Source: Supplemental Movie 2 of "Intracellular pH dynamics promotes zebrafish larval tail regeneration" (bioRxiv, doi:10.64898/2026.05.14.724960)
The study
The authors amputate the tails of zebrafish larvae at 3 days post-fertilization, follow intracellular pH and regrowth, and test what happens when pH regulation is disturbed, for example with EIPA, an inhibitor of Na+/H+ exchangers.

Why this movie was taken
It is the vehicle control (1% DMSO, no EIPA) for the neutrophil imaging, filmed after amputation; companion movies show unamputated and EIPA-treated tails. The treatment is not printed in the frames. The live, anaesthetised larva is mounted in agarose and carries Tg(mpx:dendra2), marking neutrophils (orange/yellow), and Tg(cdh1:cdh1-tdTomato), a tagged E-cadherin showing cell membranes (grey). Single panel, side (sagittal) view. Each frame is a maximum intensity projection of a spinning-disk confocal Z-stack (2-3 µm sections), registered over time; one frame every 2 min, printed clock 00:00 to 03:58 (hh:mm), covering about the first 4 h post-amputation. Filmed at room temperature (21-23°C). Scale bar 50 µm.

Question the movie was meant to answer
Where are the neutrophils in a control tail after amputation, and how, if at all, do their positions and movements change over about 4 h?

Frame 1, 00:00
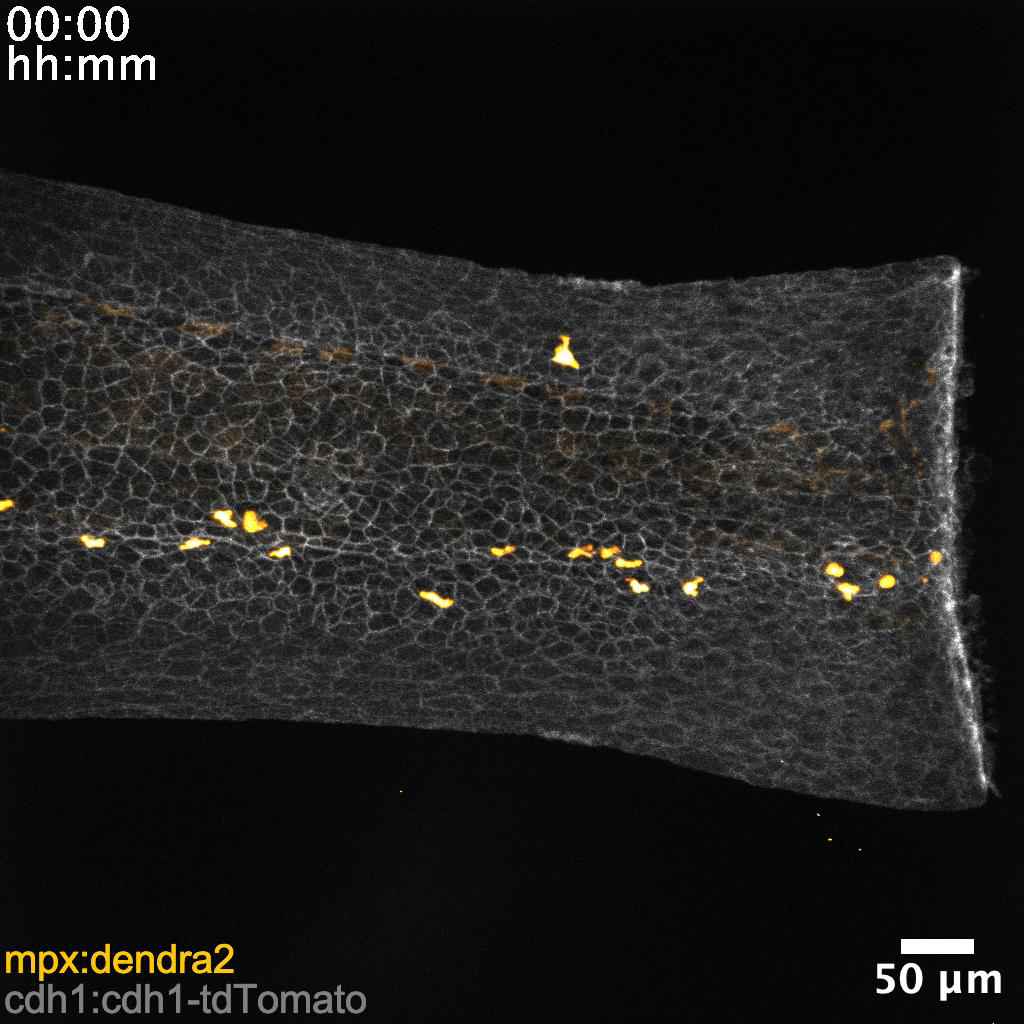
This is the tail stump of a 3-day-old zebrafish larva, with muscle and notochord at its core flanked by dorsal and ventral fin folds, all wrapped in a thin epidermis whose E-cadherin junctions outline a polygonal sheet. Neutrophils patrol such tissue by amoeboid crawling. In other zebrafish wound studies, hydrogen peroxide, lipid mediators, chemokines and molecules from damaged cells draw them to an injury, and many later leave. This vehicle control asks what they do over the first four hours with Na+/H+ exchange left intact, as the reference for EIPA.

Now the neutrophils sit mostly in the tail's interior rather than at the wound. Of roughly 18 mpx:dendra2 cells, all but one lie near the ventral border of the trunk, where the caudal vessels and blood-forming tissue run, so many are probably in or beside that reservoir. Four or five are already within about 90 µm of the cut; these may be early responders or cells stranded there by the amputation. Several of these are rounded, whereas others are elongated or lobed, as crawling cells can be, but one frame cannot show movement. Dense E-cadherin lines the cut, consistent with epidermis bunched or folded at the margin. The weak, diffuse dendra2-channel signal dorsally is probably autofluorescence.

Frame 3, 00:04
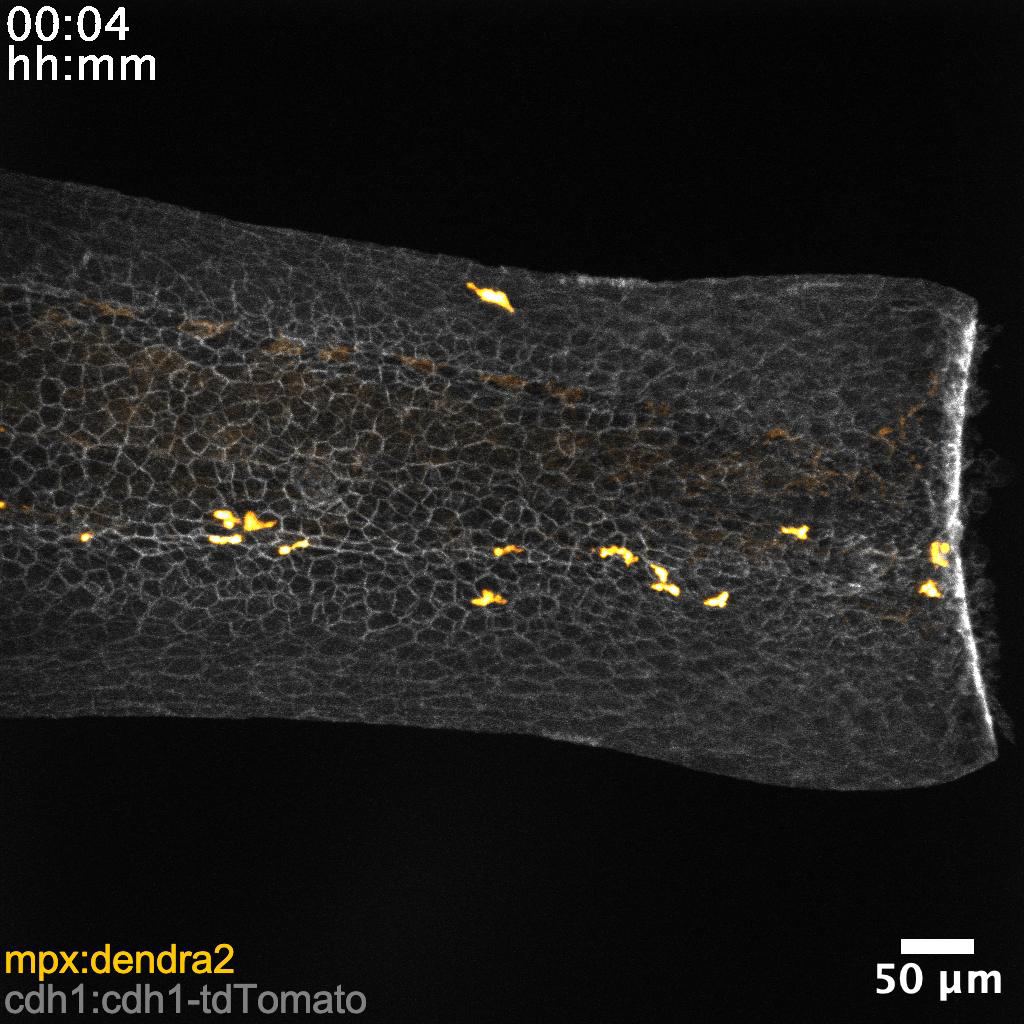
The neutrophils are crawling, and over these four minutes many drift toward the cut, though not all. Of the cells near it, two cover most of their remaining distance, and three probably now lie within roughly 20 µm of the margin, two of them touching. That argues against those cells being inert debris of the amputation. Several neutrophils farther up the ventral border shift 15-35 µm the same way, consistent with attraction to wound signals spreading into the tissue. Yet one near the cut turns back about 30 µm, and the lone dorsal cell stretches out and runs about 65 µm away, toward the dorsal fin edge, so cells this motile are not all guided by the wound. The pair farther up the trunk barely moves.

The epidermis is also reshaping: the fin corners draw inward, shortening the cut edge by about 15%, while E-cadherin signal along it intensifies. Actomyosin contraction probably gathers the margin, though curling out of plane could contribute.

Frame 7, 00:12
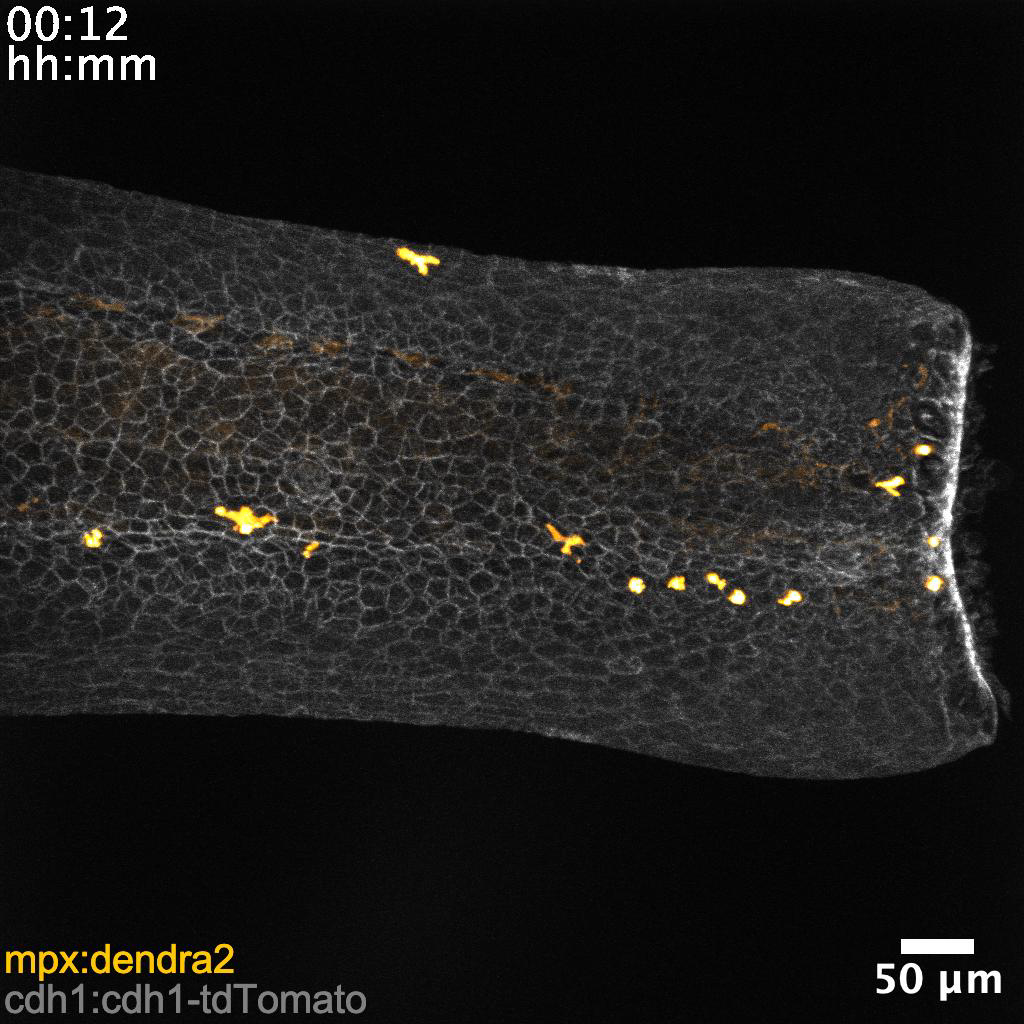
The tail's neutrophils are now mostly homing on the cut, and the response looks more directed than before. Along the ventral trunk border, a loose file of about six advances roughly 30-50 µm, or about 4-6 µm/min, while the overlying epidermal mosaic barely moves, so they are crawling rather than being carried. They change from stretched shapes to compact, spaced bodies yet keep advancing. A neutrophil ahead of them, probably the one that had turned back, first veers dorsally, then runs about 85 µm toward the wound in six minutes. Its retreat was therefore a detour, as expected of a cell resampling a noisy gradient.

At the margin, one neutrophil travels about 70 µm dorsally along the wound while two stay put and round up, so arrivals either patrol or settle. One of those two is a small body that has scarcely left its place since 00:00, so it may be a spent cell or a fragment rather than an arrival. The dorsal cell still heads away, and the trunk cluster bunches without leaving.

The cut edge tightens a little more, to about four-fifths of its starting length by 00:08, then holds. Swollen-looking, E-cadherin-outlined profiles appear beside it, possibly stressed or crumpled epidermal cells.

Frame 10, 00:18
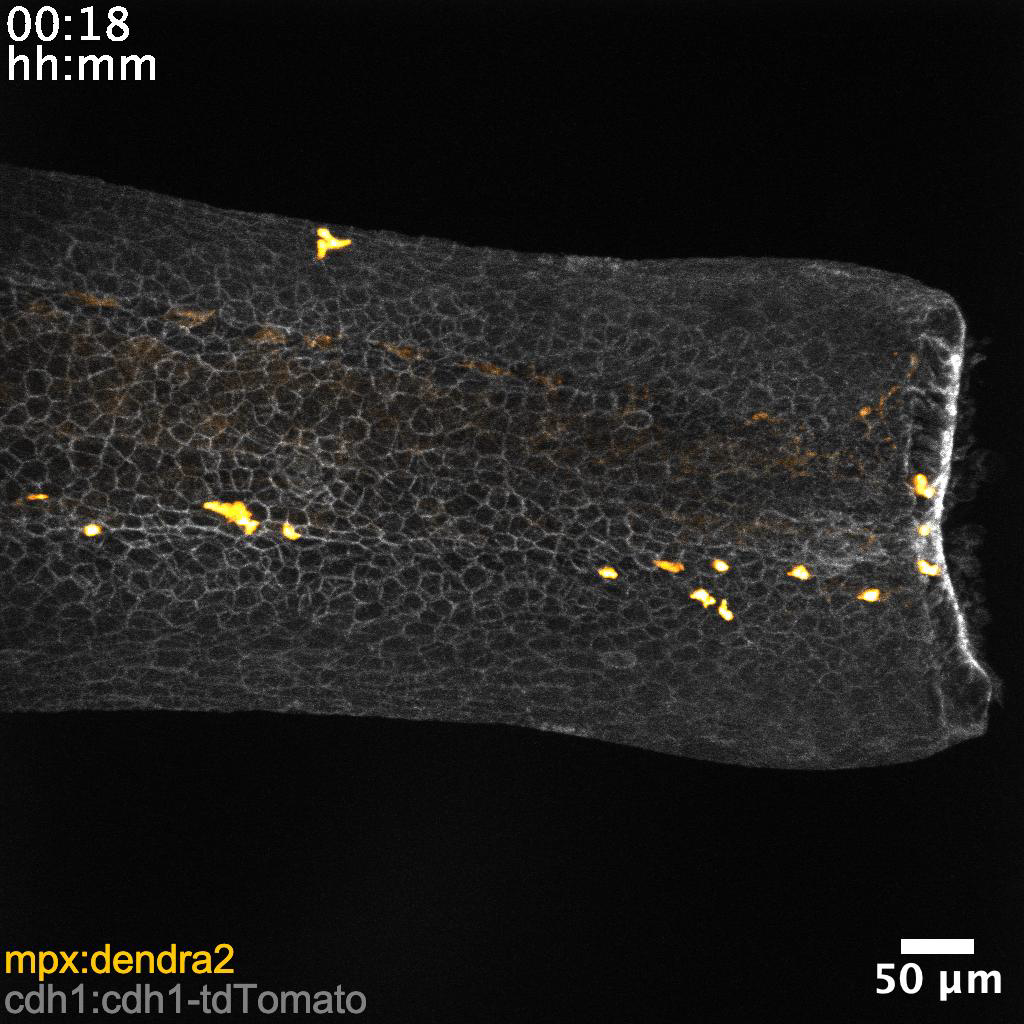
The neutrophils keep converging on the cut, but cell by cell rather than as a file. The leader covers about 55 µm, speeding up to roughly 15 µm/min in the last two minutes, and ends about 50 µm from the margin. Three or four others advance 40-70 µm, while two nearer the front stall and one of these edges ventrally. The stretched neutrophil at the rear separates into two cells, probably neighbours that overlapped or lay at different depths.

At the wound, the neutrophil that arrived last rounds up and meets the one that had gone dorsally, which has doubled back about 25 µm. The contact may be chance or local neutrophil-to-neutrophil attraction. The other two at the margin stay put, making four there. The dorsal neutrophil runs another 60 µm headward, and the trunk cluster stays, so recruitment remains selective.

The swollen epidermal profiles now look more like a band elongated toward the cut, suggesting stretching or folding under tension rather than simple swelling.

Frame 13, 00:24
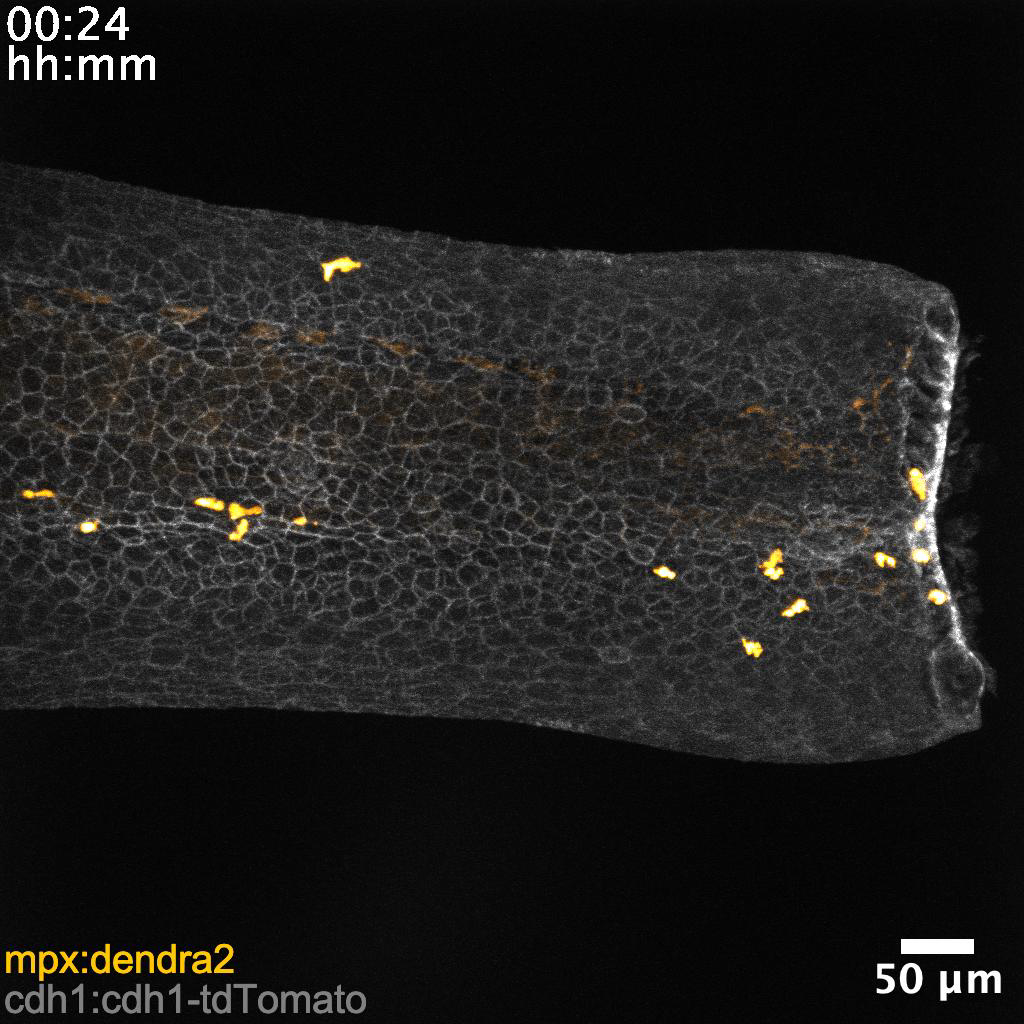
Recruitment is turning into accumulation, as neutrophils brake on reaching the cut. The leader covers about 27 µm in two minutes, then slows and rounds up against the margin, probably making five there, counting the small body that has not moved. The cell behind it swings dorsally, then back ventrally, ending within about 25-30 µm of the edge, so these cells steer as they approach. At the wound, the touching pair separates and then seems to reunite. They remain motile locally without leaving, as expected if signal is highest at the edge.

Farther back, one neutrophil catches up with another and they advance together, while the rearmost keeps a steady 6 µm/min or so. Two neighbours diverge, one toward the wound and one into the ventral fin. The dorsal neutrophil stops its headward run and turns inward and slightly tailward; one turn cannot show attraction. The trunk cluster loosens into distinct cells but stays.

A rounded, E-cadherin-outlined profile enlarges at the ventral corner although the cut edge is no longer shortening. Epidermis folding along the gathered margin is possible, and swelling now seems at least as likely.

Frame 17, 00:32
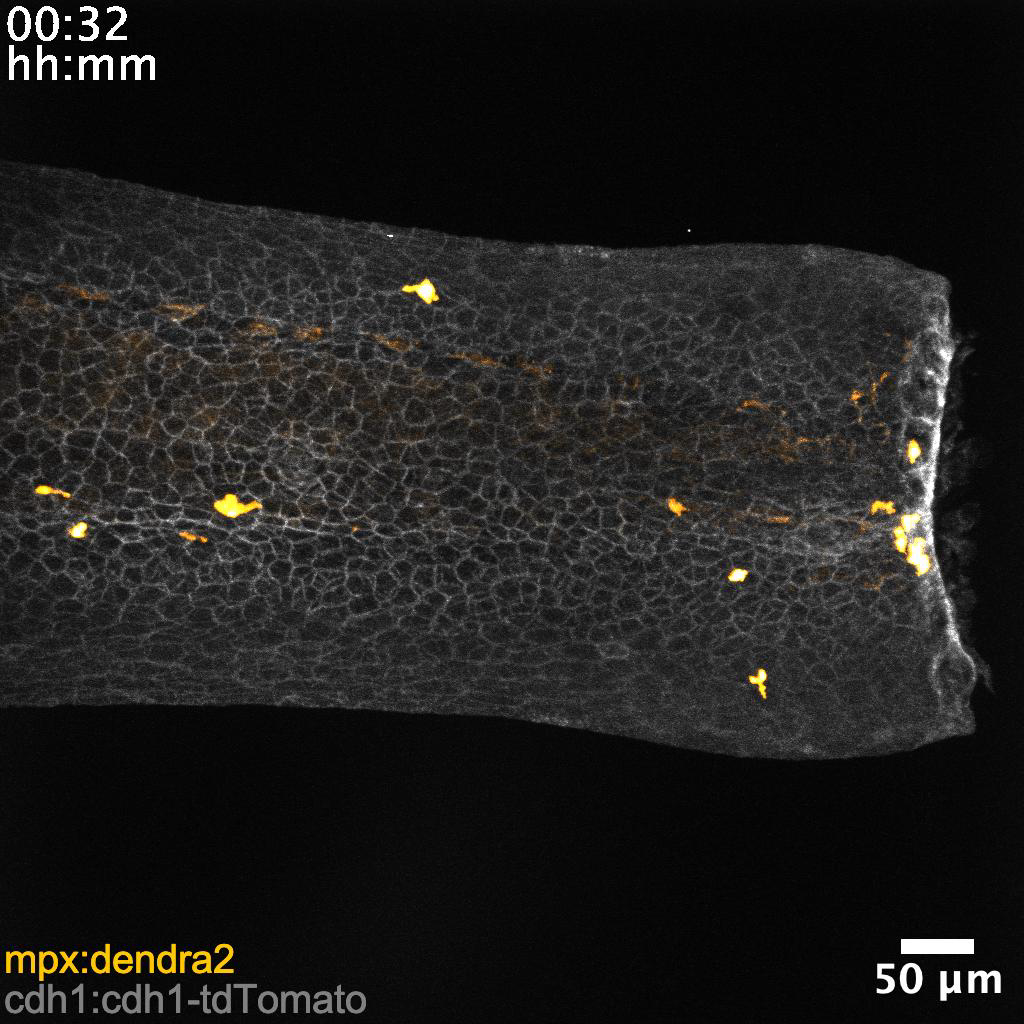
The neutrophils at the wound are now gathering into one cluster, which looks like the start of swarming. The most ventral cell at the margin moves dorsally to join its neighbours, the touching pair separates and one partner runs ventrally into the group, and new arrivals merge with it. About six cells now crowd the edge near the ventral trunk border, with one left dorsally. Moving along the wound toward each other suggests a local attractant as well as the wound gradient; in other zebrafish wounds, neutrophils relay signals such as LTB4 (PMC7372224), and swarms can form around a rounded, non-motile pioneer (PMC8298094). The small immobile body lies in or beside this cluster, but nothing here shows that it attracts the others. A hotspot of damage could also explain the gathering.

Recruitment remains uneven. Of the two that had been advancing together, one continues woundward while the other turns back about 75 µm, headward and dorsally. The rearmost keeps its 6 µm/min, and the ventral-fin cell wanders ventrally. The dorsal neutrophil has now run about 60 µm tailward, making long-range attraction more plausible. The trunk cluster mostly stays and regroups. The cut edge has begun to lengthen again, by 3-4%.

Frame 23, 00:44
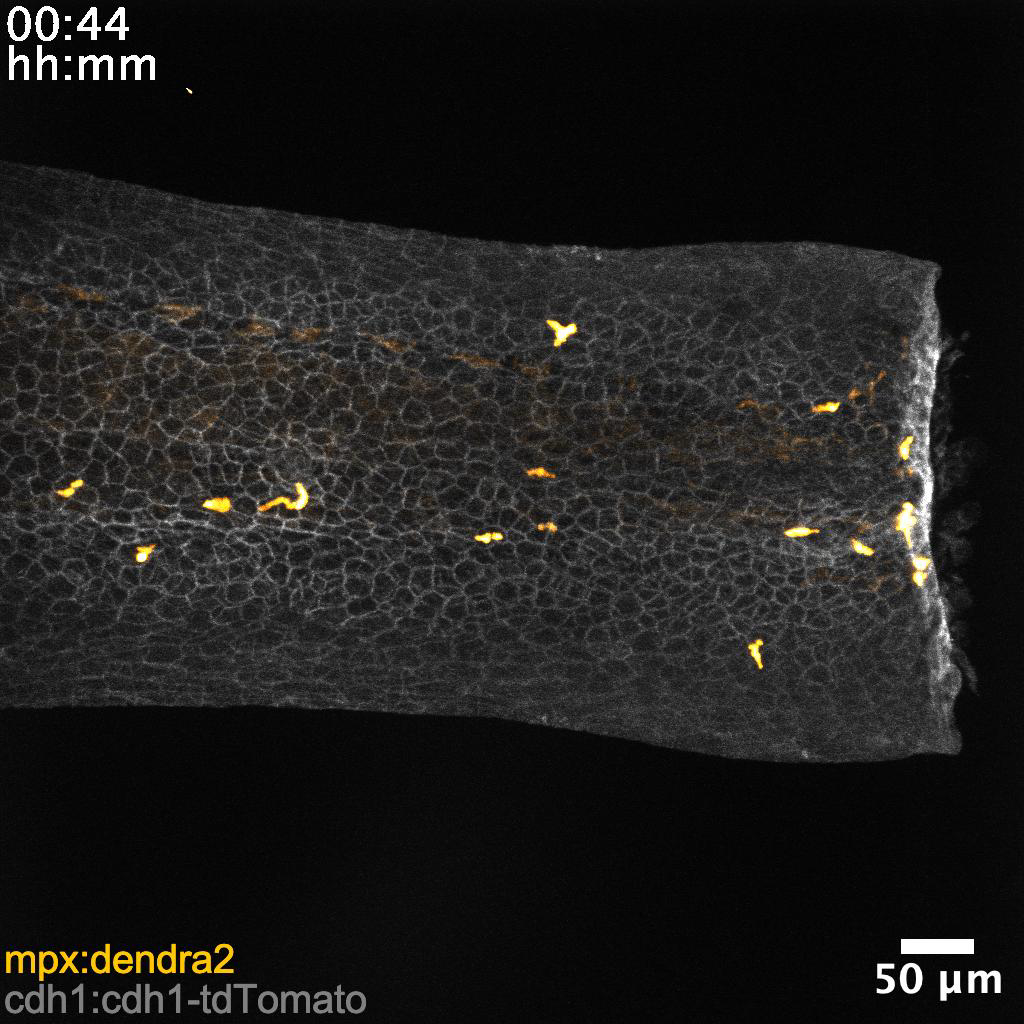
Neutrophils are now leaving the wound as well as arriving, and the cluster is loosening rather than growing into a full swarm. The dorsal cell at the margin moves dorsally, then turns headward and ends about 75 µm from the cut, while a cell from the cluster's edge takes roughly its former place. A second cell backs out of the cluster and meets an incoming neutrophil; they part, but whether they passed or bounced is unclear. So arrival is reversible within 45 minutes, perhaps because attractant is fading or receptors are desensitizing.

The neutrophil that had turned back continues headward for about 95 µm, yet the dorsal cell runs about 100 µm tailward. The trunk reservoir is also mobilizing: one cell travels about 90 µm toward the wound along the ventral border, and another stretches tailward from the cluster.

The epidermis is relaxing: the cut edge lengthens by about 7%, the ventral bulge shrinks and the distorted band regains its mosaic, favouring reversible folding, though cell-volume recovery is possible.

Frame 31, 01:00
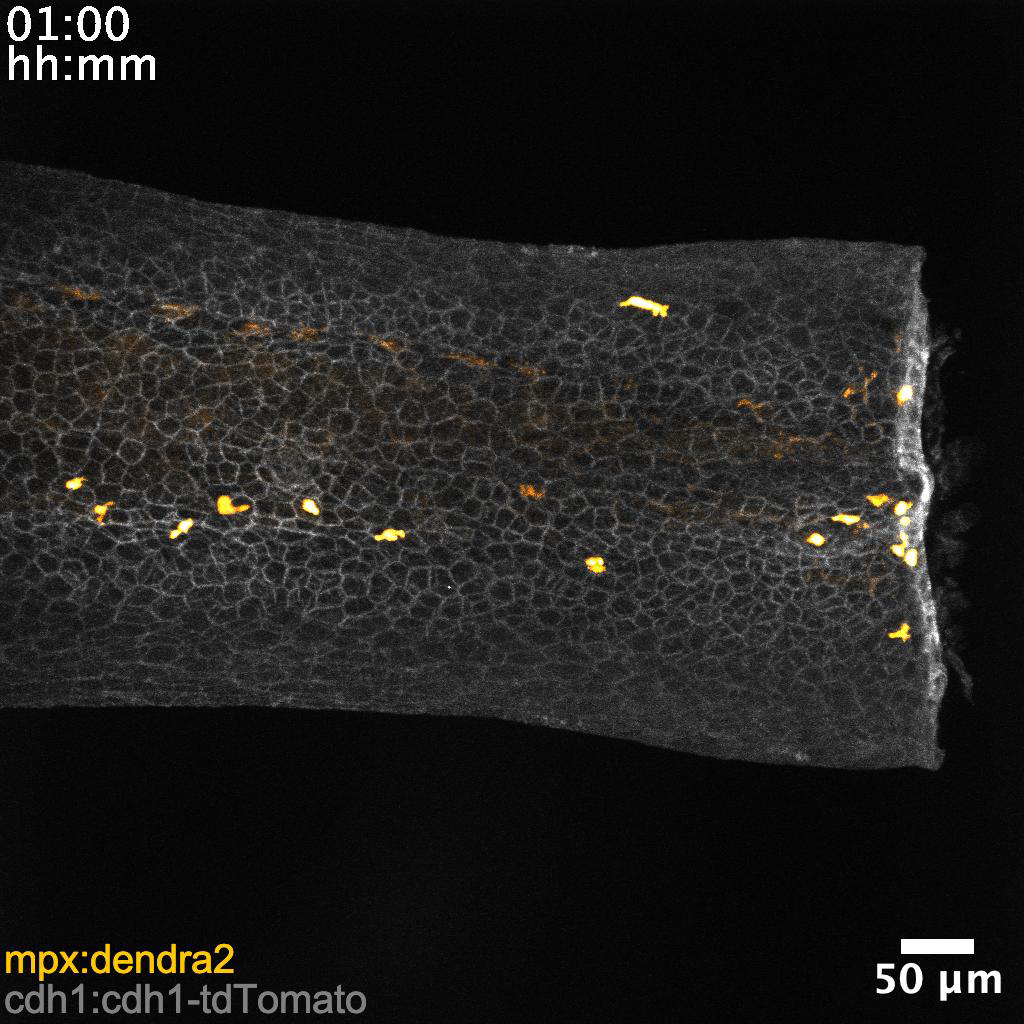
The wound's neutrophils are turning over: cells still arrive, but others leave, so the cluster shrinks to about four compact bodies, one of them the small one that never moves, rather than swarming. Three neutrophils now lie in a loose file about 30-75 µm headward of the edge. At least one probably approached and turned back, while others probably backed out of the cluster. The ventral-fin cell, which had wandered, crawls about 100 µm to the margin, and a cluster cell strays ventrally and returns. This favours a weak or patchy attractant over simple loss of responsiveness.

The earlier dorsal leaver continues about 75 µm headward, then disappears from the projection, probably by moving out of depth or into a vessel. The far dorsal neutrophil first moves inward, then reverses and runs almost 100 µm tailward and dorsally. One trunk-reservoir cell advances roughly 70 µm woundward, and a dim newcomer appears behind it.

The epidermal edge lengthens another 7% or so, nearly to its starting length, consistent with relaxing tension. Over the trunk core, however, it now bows slightly outward beside a notch in the E-cadherin-rich band, so the margin is still deforming locally.

